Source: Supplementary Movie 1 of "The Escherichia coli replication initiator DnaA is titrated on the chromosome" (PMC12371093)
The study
The authors fuse DnaA, the protein that starts chromosome replication, to the photoactivatable fluorescent protein PAmCherry2.1 at its native locus. They track single molecules in live E. coli, wild-type or lacking DnaA-regulating loci, grown at slow, intermediate or fast rates, to ask how DnaA interacts with the chromosome.

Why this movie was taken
It is a representative example of the raw tracking. Cells are immobilised on agarose at room temperature; a 405 nm laser activates a few molecules at a time and a 561 nm laser images them, at 10 ms per frame. One panel: unfiltered tracks from the first 3000 frames of one condition (which strain and growth rate is not stated) accumulate over a brightfield image of the cells (grey). Each track is coloured differently; the meaning of individual colours, magenta dots and open circles is not explained. Only a small part of a field of view is shown. Scale bar length not given.

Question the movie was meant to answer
Where in the cells are single DnaA molecules detected, and how do they move?

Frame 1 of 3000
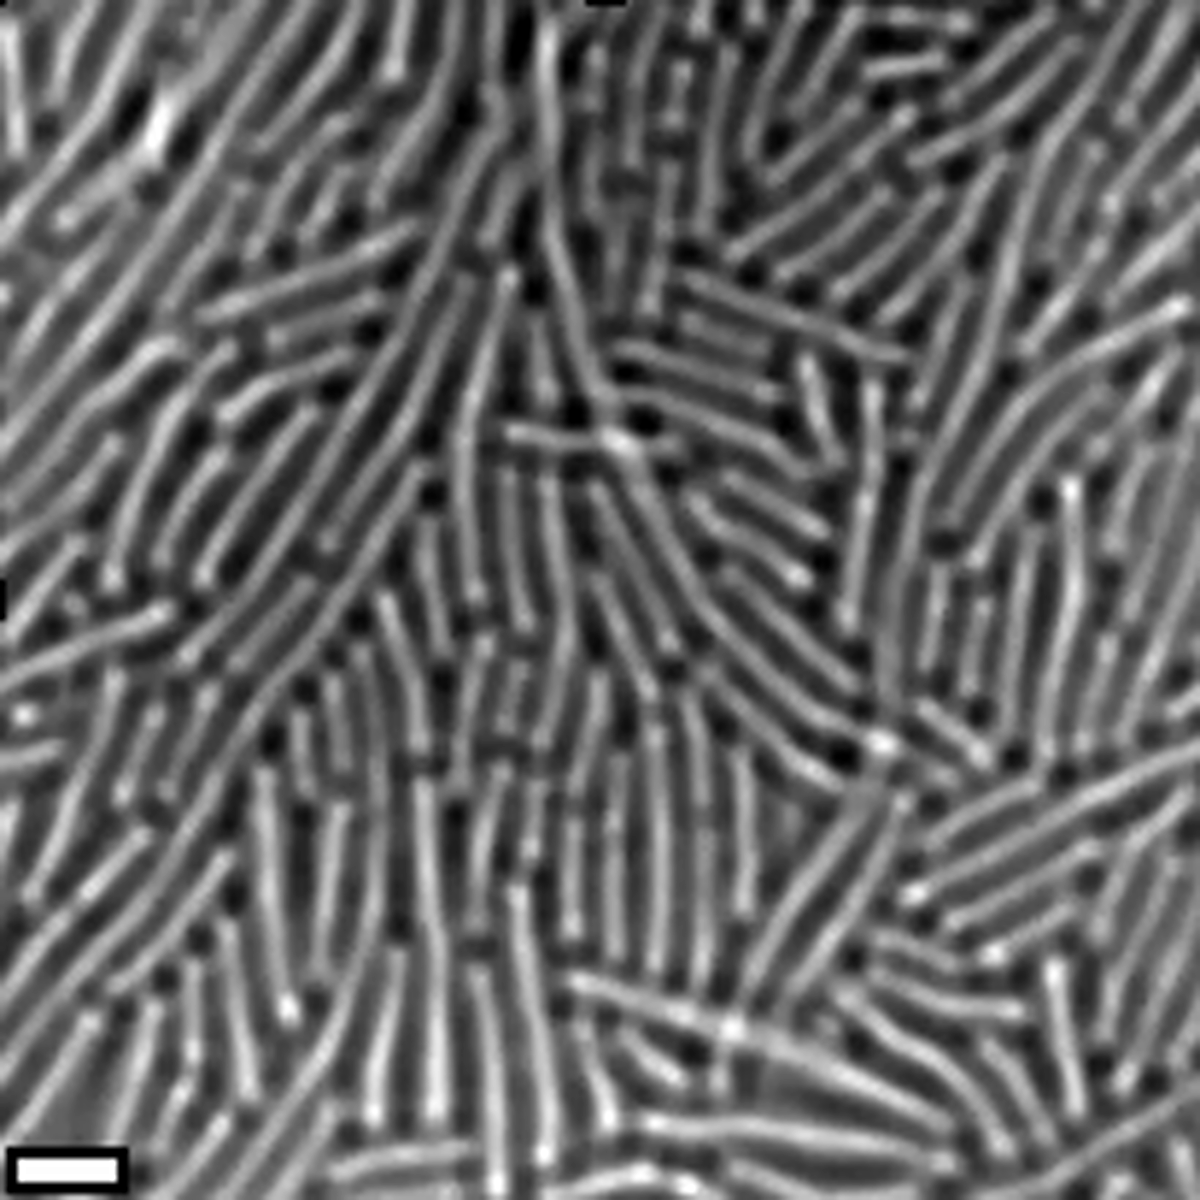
These Escherichia coli cells carry DnaA, the ATPase that starts chromosome replication, fused to PAmCherry2.1 at its native locus, so the fusion should be made under the cell's own regulation. From other work, DnaA-ATP assembles on DnaA boxes at oriC, opens the duplex and helps load the DnaB helicase. Its activity is then restrained by ATP hydrolysis, promoted by Hda with the DNA-loaded clamp and by the datA locus, while DARS1 and DARS2 regenerate DnaA-ATP. DnaA also binds many other chromosomal sites, so a single molecule may alternate between diffusing, scanning DNA and pausing on it. At 10 ms per frame, the experiment can separate fast movers from molecules held by the slowly moving nucleoid, and 3000 frames cover only about 30 s, too short for appreciable growth.

At present no DnaA track has been drawn. PAmCherry is dark until photoactivated, so this says nothing about DnaA abundance. The rods lie packed in aligned patches, mostly one layer deep, and a few cross, where a track could not be assigned to one cell. Lengths vary widely; the longest may be undivided cells or end-to-end chains. Brightfield does not resolve nucleoids, so binding must be inferred from motion.

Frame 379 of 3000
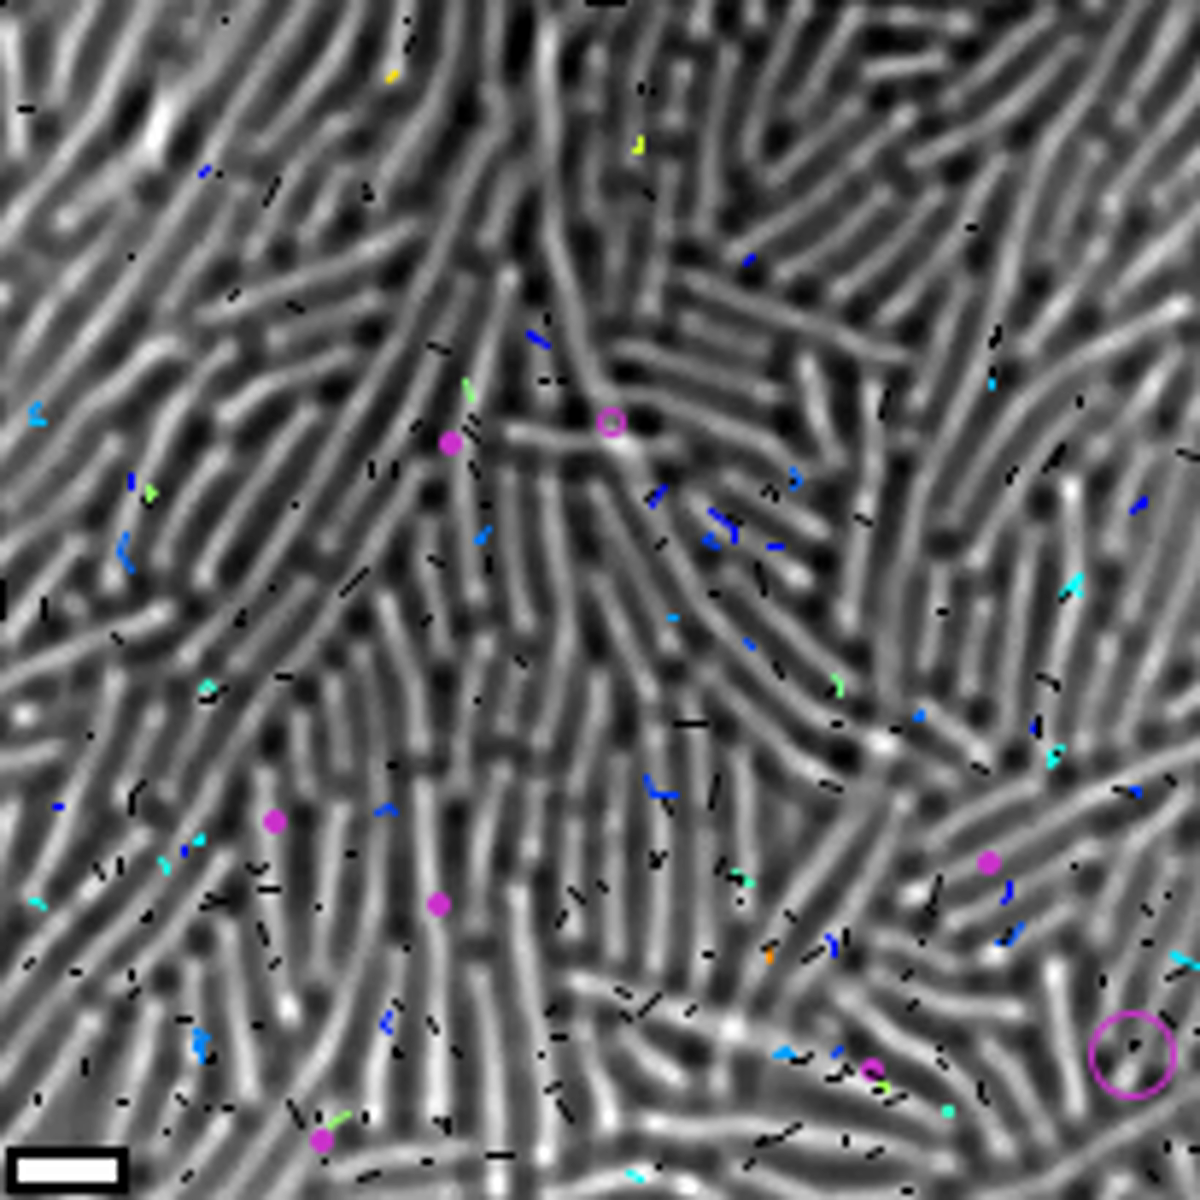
DnaA molecules are now being caught one at a time in many cells, and over nearly 4 s their tracks build up as short, scattered traces. Most cover less than half the spacing between neighbouring rods, roughly half a cell width, and nearly every clearly drawn track is finished within about 50 ms. Some are compact, as expected if DnaA is held on chromosomal DNA, but so few steps can look confined by chance; others stretch, often along the rod, as if the molecule is diffusing or making brief DNA contacts. Fluorophore bleaching or loss from focus probably ends most tracks (PAmCherry tracks in live E. coli end mainly by bleaching, PMC6372142), so short tracks do not mean short binding.

Traces lie along the rods' length, with no obvious single site per cell. That fits DnaA spread over many nucleoid sites, but sampling is too sparse to test for enrichment at oriC. The lower half has more tracks, perhaps from uneven laser illumination. A few traces seem to bridge neighbouring rods; linking errors in these unfiltered data are likely, but the tracks as a group sit about a fifth of a rod spacing to one side of the cells, so some may belong inside one rod. The cells are one still image, so growth or movement cannot be judged.

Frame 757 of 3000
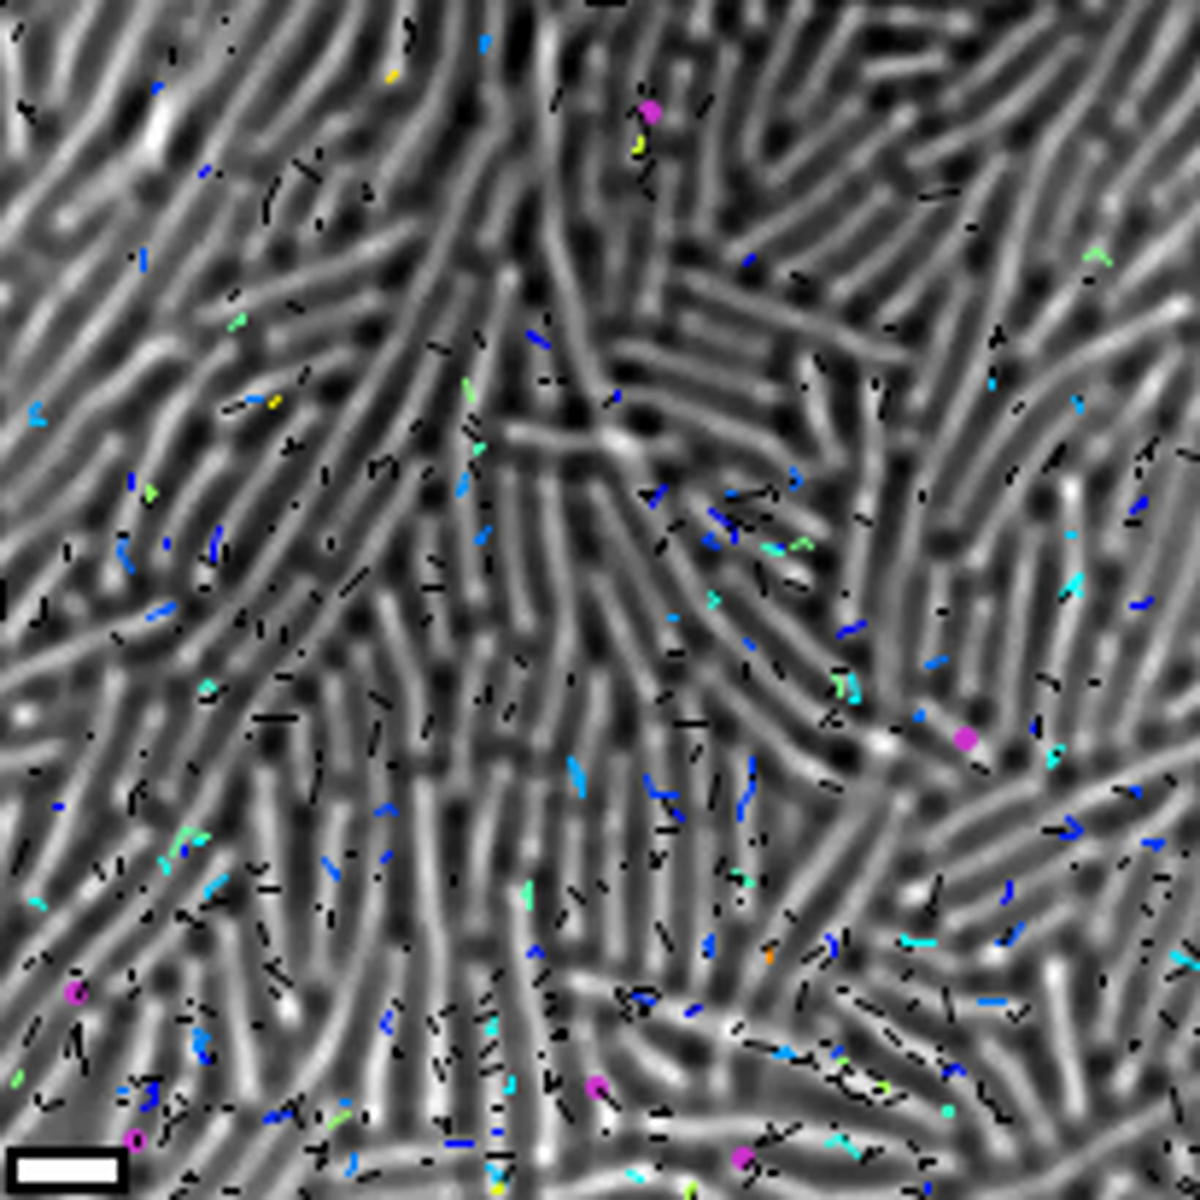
DnaA molecules keep lighting up, being followed briefly and going dark, so this interval adds new samples of where DnaA goes without implying that DnaA is accumulating. In one lower-central rod, a molecule is first detected at frame 421 and by frame 426 has left a trace along the long axis, about 1.4 rod spacings long. Covering that distance within some 50 ms is far beyond what a molecule held on one DNA site could do, so this one was probably diffusing through cytoplasm and nucleoid, perhaps with brief DNA contacts.

Nearby, loose traces in a nearly transverse cell become a tight knot, mostly within 0.2 s (frames 386 to 406), with one more trace about 2 s later. Such a brief volley is best explained by one molecule on local DNA whose track breaks up as it blinks; several overlapping molecules remain possible, so it is not evidence of an oriC cluster.

Several long rods near the lower edge now carry successive traces along much of their length, strengthening the case for dispersed DnaA. The upper-right patch remains nearly empty, as uneven activation or detection would produce, though expression differences cannot be excluded.

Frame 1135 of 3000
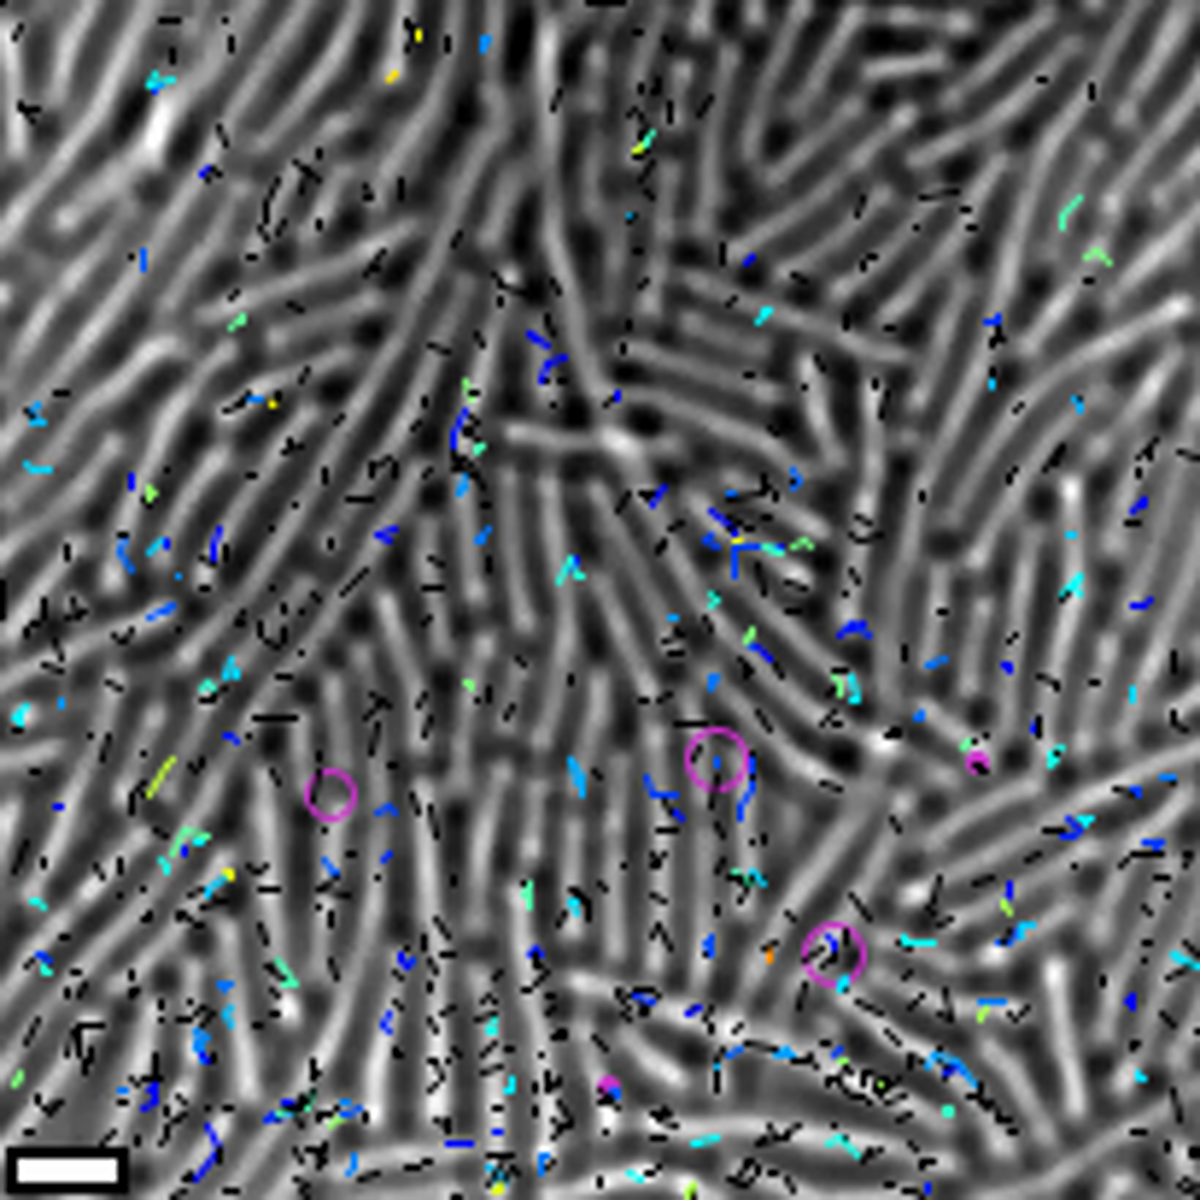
DnaA keeps being sampled as a mixture of confined and travelling molecules over these 3.8 s. Among left-hand rods, one molecule leaves a straight trace about one rod spacing long by frame 1011; it runs parallel to the cells but is drawn in the gap between two of them, so its cell is uncertain. In a rod just left of the crossing cells, a second leaves a bent trace of similar length by frame 1111, along the cell edge. Each is complete within about 50 ms, far too fast for chromosome movement to carry bound DnaA that far, so both were probably diffusing, perhaps with short DNA contacts. Many other new traces stay compact, consistent with DnaA held on the nucleoid, though very short tracks can look confined by chance.

Several lower rods now carry traces at many positions along their length, which supports dispersed DnaA contacts more than one dominant site. A few tracks also appear around the sparse upper-right patch, so at least some cells there make detectable DnaA. A right-angled trace in the crowded centre, drawn whole by frame 931, cuts across the local cell direction and may be a linking error.

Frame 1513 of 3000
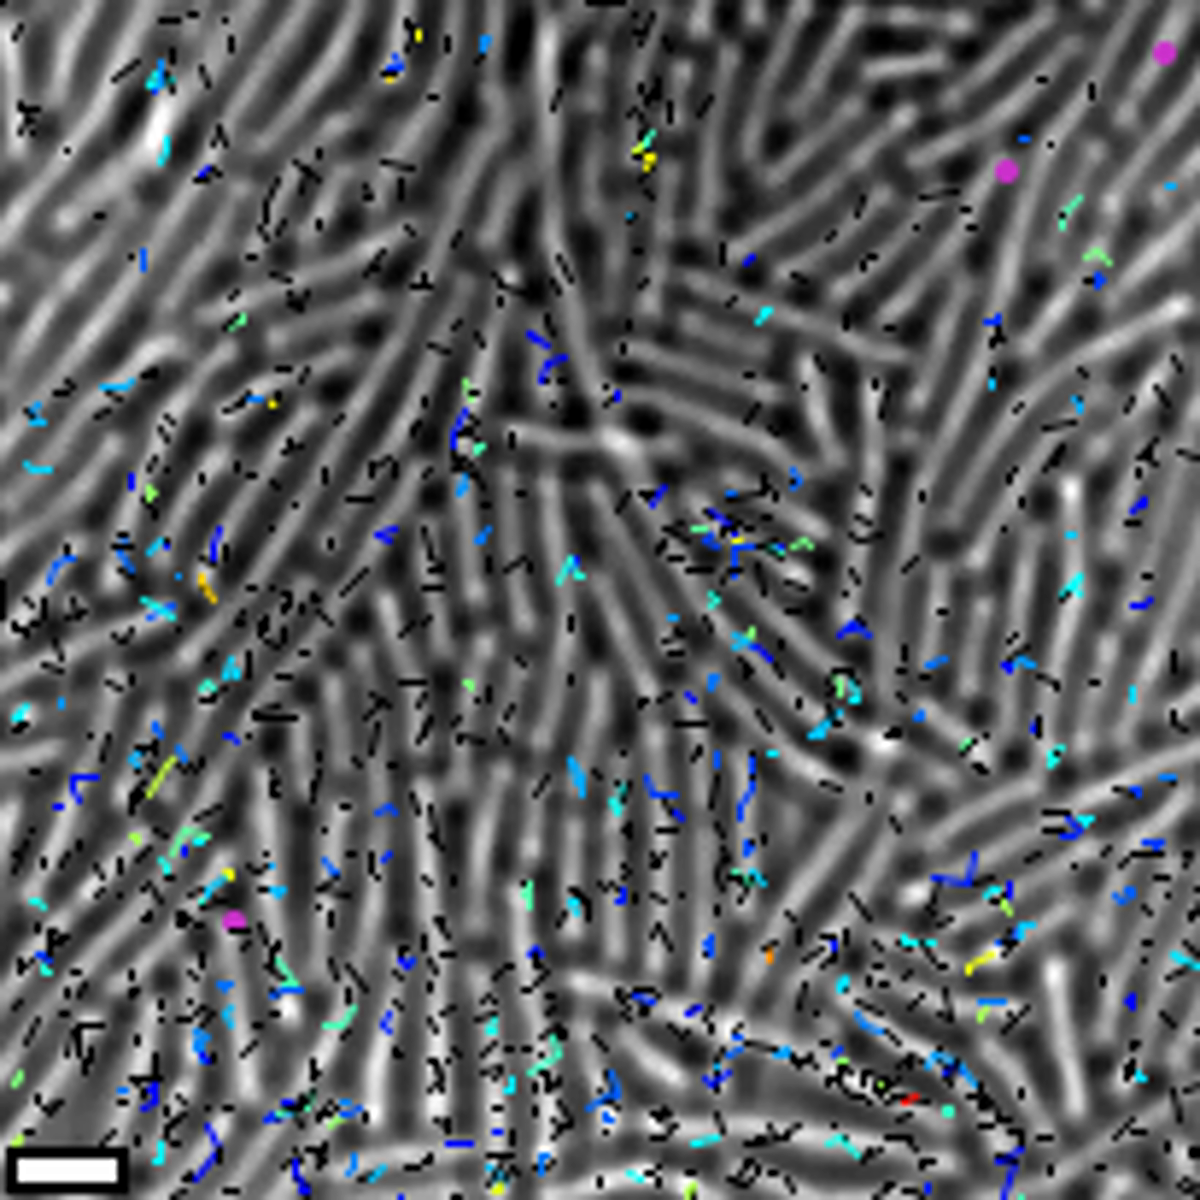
DnaA continues to show both local confinement and wider excursions as new molecules are activated, and this interval holds several of the longest tracks so far. In a left-hand cell, one molecule is caught mid-track: its trace is partial at frame 1196, and by frame 1201 it has gained a second arm at nearly a right angle. Such a turn, over less than a cell width in some 50 ms, fits diffusion with possible brief DNA contacts, although the second arm runs across the rod toward its neighbour, so a linking error could also produce it. Toward the lower right, another angular trace longer than a rod spacing is complete by frame 1266 and likewise crosses the local rods.

In an upper-central rod, a compact trace appears beside an older one by frame 1346. This could be a second molecule visiting the same nucleoid region or the first PAmCherry blinking back on, so repeated detections there do not establish a preferred site.

New traces also appear elsewhere in the lower and central cells, further filling in the dispersed pattern. The upper-right patch gains few, so its sparsity still cannot be read as low DnaA.

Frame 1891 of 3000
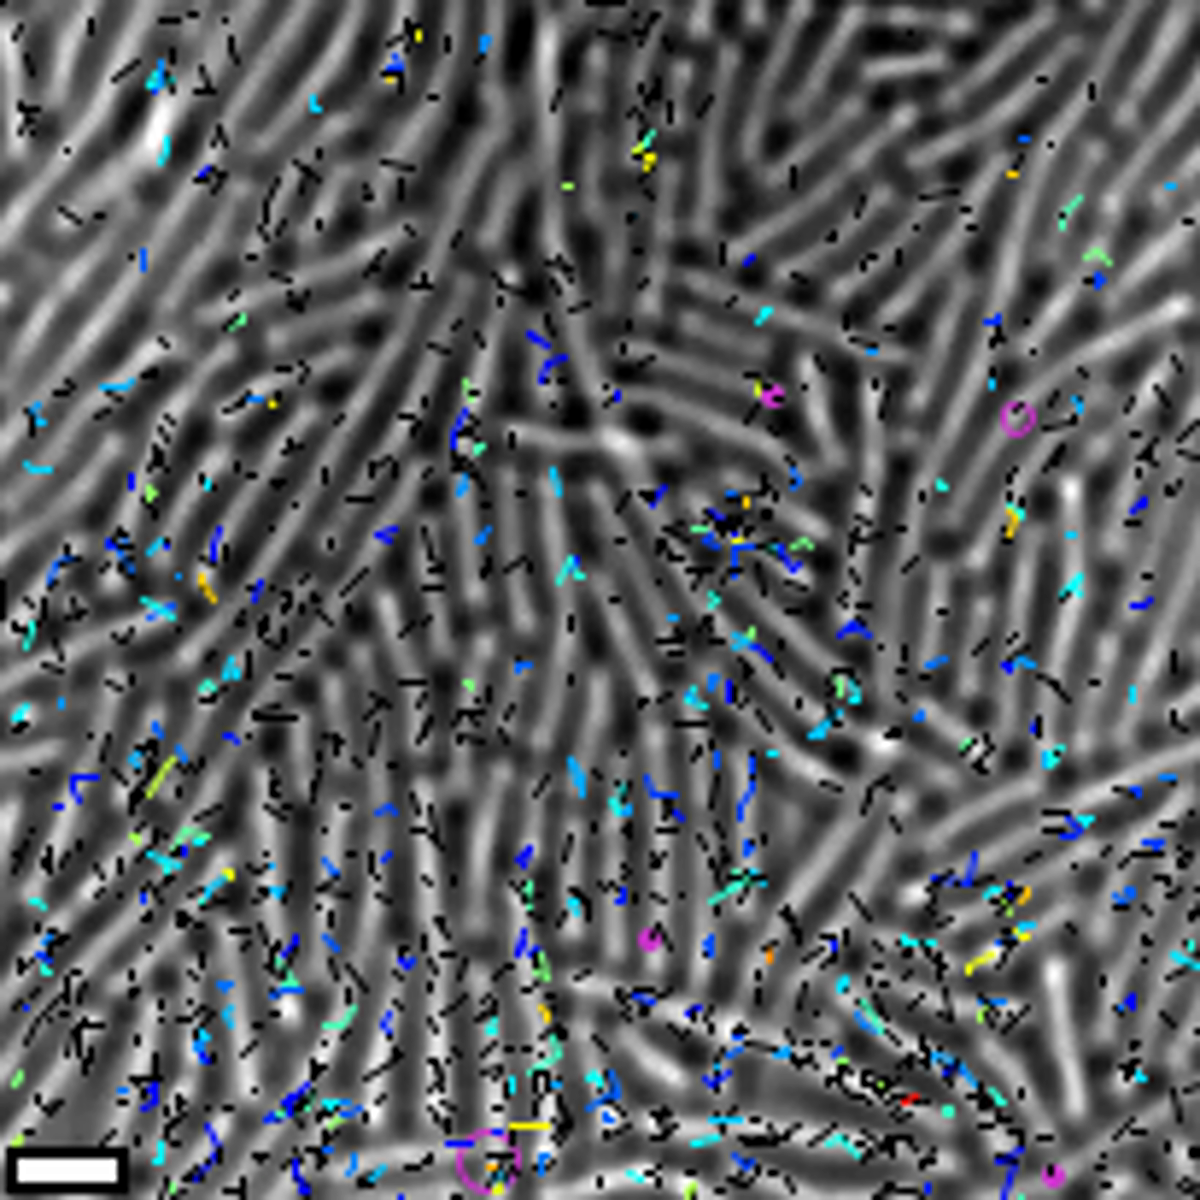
DnaA molecules continue to be found at new places in the same cells. Along a narrow strip of lower-central rods, possibly a single cell or an end-to-end pair, two traces appear by frames 1611 and 1621, nearly two rod spacings apart, and two more farther along by frames 1846 and 1886. Separate activations thus catch DnaA at different positions, more consistent with many contact sites along the nucleoid than with one dominant focus. The gaps do not show one molecule moving between them.

The central knot also gains traces by frame 1639, but its cells are crowded and may overlap, so this could reflect more DNA and more molecules in projection.

Two longer traces deserve caution: a straight one near the bottom by frame 1676 and an oblique one by frame 1866 both run across the local rod axis. Diffusing DnaA cannot leave its cell, so tracks crossing cell boundaries probably link different molecules, although the small offset between tracks and cell image blurs which ones truly cross. The upper-right patch stays sparse.

